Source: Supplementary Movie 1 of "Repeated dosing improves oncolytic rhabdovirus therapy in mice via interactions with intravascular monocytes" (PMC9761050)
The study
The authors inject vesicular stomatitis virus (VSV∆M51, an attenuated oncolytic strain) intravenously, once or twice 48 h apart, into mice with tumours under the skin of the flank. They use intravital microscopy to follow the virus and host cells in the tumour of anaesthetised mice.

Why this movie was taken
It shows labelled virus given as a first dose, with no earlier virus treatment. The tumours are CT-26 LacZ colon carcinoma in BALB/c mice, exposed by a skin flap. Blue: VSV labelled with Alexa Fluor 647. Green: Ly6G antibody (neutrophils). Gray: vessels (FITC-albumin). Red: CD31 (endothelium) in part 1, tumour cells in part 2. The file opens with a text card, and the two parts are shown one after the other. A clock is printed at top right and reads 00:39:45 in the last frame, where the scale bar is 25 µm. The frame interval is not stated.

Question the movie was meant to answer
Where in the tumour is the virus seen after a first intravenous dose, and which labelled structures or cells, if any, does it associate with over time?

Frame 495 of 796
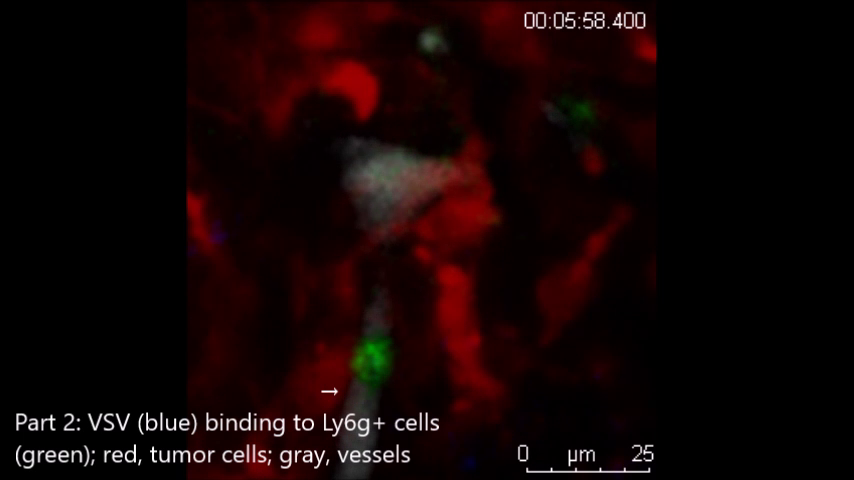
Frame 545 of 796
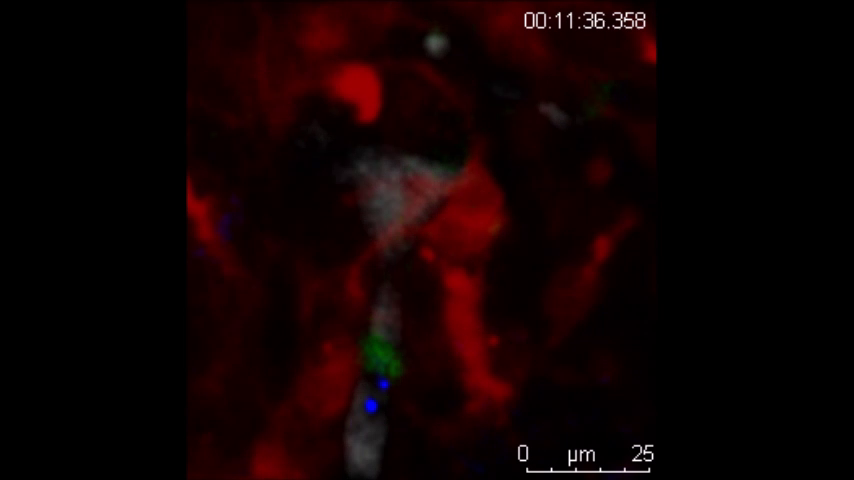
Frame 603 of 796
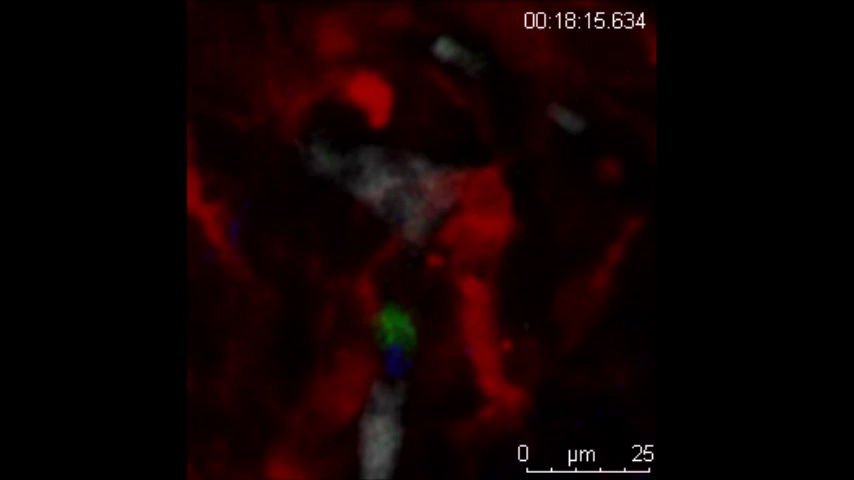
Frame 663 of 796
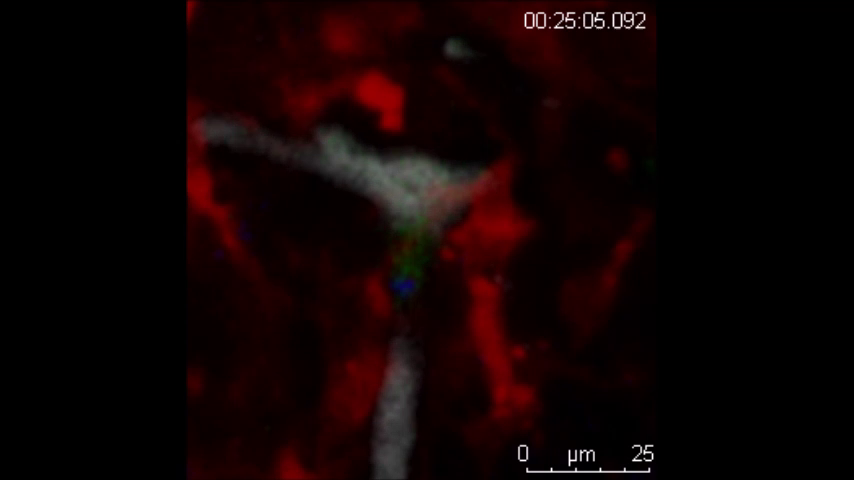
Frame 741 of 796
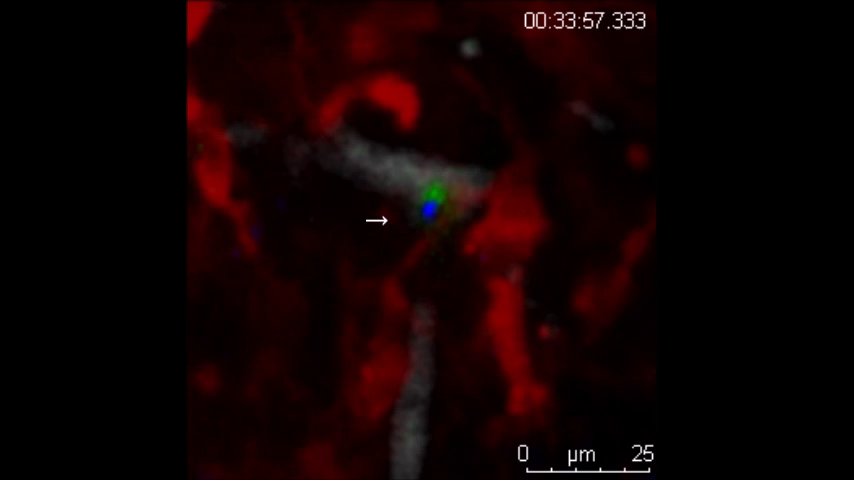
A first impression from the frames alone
Virus cargo changes ends on a moving neutrophil: rear, within the Ly6G body, then rear again, ending as one compact focus. Seen: separate spots lie at the trailing end (545–571), become a dim diffuse patch behind the body (593–603), overlap the Ly6G body (616–638), are at the rear again (660–663), and end as a compact bright spot (726–793). Known: crawling leukocytes sweep surface-bound particles rearward into the uropod, so forward movement relative to the body is not expected from simple capping. Inference: phagosome transport, a temporary polarity reversal, or the cell body deforming around a fixed cargo could do this. Virus is very faint near 21:10 and 27:59, so cargo identity is inferred.

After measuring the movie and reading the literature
Virus on a neutrophil shifts rear, front, rear
On the one neutrophil followed (1 of 1 in this movie part), labelled virus sits behind the Ly6G-stained body, breaks up and almost fades from view, reappears as a clump in the front half of that body, and ends at the rear when the cell crawls past the nearly still clump; it is not proven that it is the same virus throughout.

This is one cell and one event, and the key test failed to settle it: the virus cannot be followed without a break. A neutrophil blocks a tumour capillary and catches clumps of labelled virus from the blood. The first reader said the virus changes ends on this cell. The pixels support the sequence of positions, and the virus reaches not just the Ly6G body but its front half.

At first the virus lies behind the Ly6G body, in a plasma-free zone that is probably the Ly6G-poor rear of the cell. From about frame 605 it breaks into two to four dim objects, some climbing into the body. The signal drops to about 1%, near noise at 633-635. By 639-647 one clump lies at 0.23-0.28 of the Ly6G span. If it is the same virus, it moved about 9 µm forward while the body moved under 2 µm, so this leg is not a cell sliding over fixed cargo.

The return is different. For 109 s the clump moved 1 µm while the Ly6G centre moved about 11 µm. The cell crawled past it and then towed it. This is ordinary for a particle on, or touching the wall beside, a crawling leukocyte. In part 1, three of three wall-bound spots stay put as a neutrophil travels past, so a change of relative position alone proves no transport.

The first reader missed a second Ly6G-positive object that comes up the capillary at 625-627 and is at the junction by 631, just as the virus fades most. Resident Ly6G then brightens and fills the plasma-free zone. Mechanical disturbance is a fair but untested cause; exchange of cells is not excluded.

Evidence against: no other movie repeats the front excursion (0 of 3). A new clump caught from the blood, or dots rotating out of the optical section, would look much the same. Blue also fades at 657 and 689 and recovers, which shows that focus can hide a cargo, but also how unreliable the brightness is. Nothing tells surface from internal virus.

Movie 2 has a neutrophil carrying virus on a Ly6G-bright tip; Movies 3 and 4 do not test it. The paper reports binding, with a still of virus at both ends of a neutrophil, but not this sequence. Back-and-forth crawling of neutrophils in capillaries is known. My few searches found no report of forward-moving virus cargo, which is weak evidence. It is a lead, not a finding.

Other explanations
(a) New cargo: old virus left focus or detached, a new clump was caught at 637-643. For: signal falls to about 1% and the focus appears within about two kept frames; this cell caught a clump from the flow at 539-549. Against: weak blue at intermediate positions at 633-637, no arriving particle seen. About 25%.
(b) Focus or rotation only: dots go around or out of a thin section and the projection changes. For: blue and Ly6G brightness both swing, blue fades and recovers at 657 and 689. Against whole-field defocus: red signal is steady. About 30%, overlapping with the best explanation.
(c) Cell exchange: the arriving Ly6G+ object replaced the resident, or the dark virus-bearing rear zone at 573-627 was a separate Ly6G-low leukocyte. For: coincidence at 625-631, Ly6G peak about doubling, a dark round zone ringed by virus at 625-627. Against: a bright object (peak 152; 166 and 229 on arrival) is seen leaving at 631 and a resident keeps the place, which does not settle which cell left. About 15%.
(d) Phagosome transport: allowed by about 9 µm in 82 s, no internalisation marker. About 15%, a variant of the best explanation.
(e) Fixed cargo with body deforming, forward leg: made unlikely by lab-frame movement if the cargo is the same. Control, part 1: 3 of 3 wall-bound spots stay put (SD 0.5-2.2 px) as a neutrophil travels along that vessel.
(f) Drift, repeated frames: rejected.
The percentages overlap and do not sum to 100.

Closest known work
Nearest opened: PMC4192594 (passages): neutrophils crawl randomly back and forth in skin capillaries and impair perfusion; same setting of plugging and direction change, no cargo position within the cell. PMC9761050 (source, opened): same movie, reports binding only. What is left as new is one cell's front excursion and regrouping of virus, with identity unproven. Abstract openings only: PMC2671458, flotillins/PSGL-1 gather in the neutrophil uropod, rearward only; PMC5299216, surface bead moved rearward on a fibroblast lamellipodium; PMC10431918, uropod detachment in vivo; PMC7570176, VSV and neutrophils, no subcellular tracking in the part seen; PMC4197085, MTOC constantly repositions in migrating leukocytes, a possible route for internal cargo.

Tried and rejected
Sample drift and repeated frames. Whole-field defocus or bleaching: red stays steady, blue recovers. Fixed-cargo illusion for the forward leg (part 1 control). Plasma exclusion as exact whole-cell outline: only partly usable, as the capillary above and below is often dark without a cell. Thresholded tracking failed to prove continuity: no object at 629, near noise at 633-635. First control windows on part 1 were misplaced and redone. Not run: a separate blue noise-floor test, and tracking of the Movie 2 neutrophil.

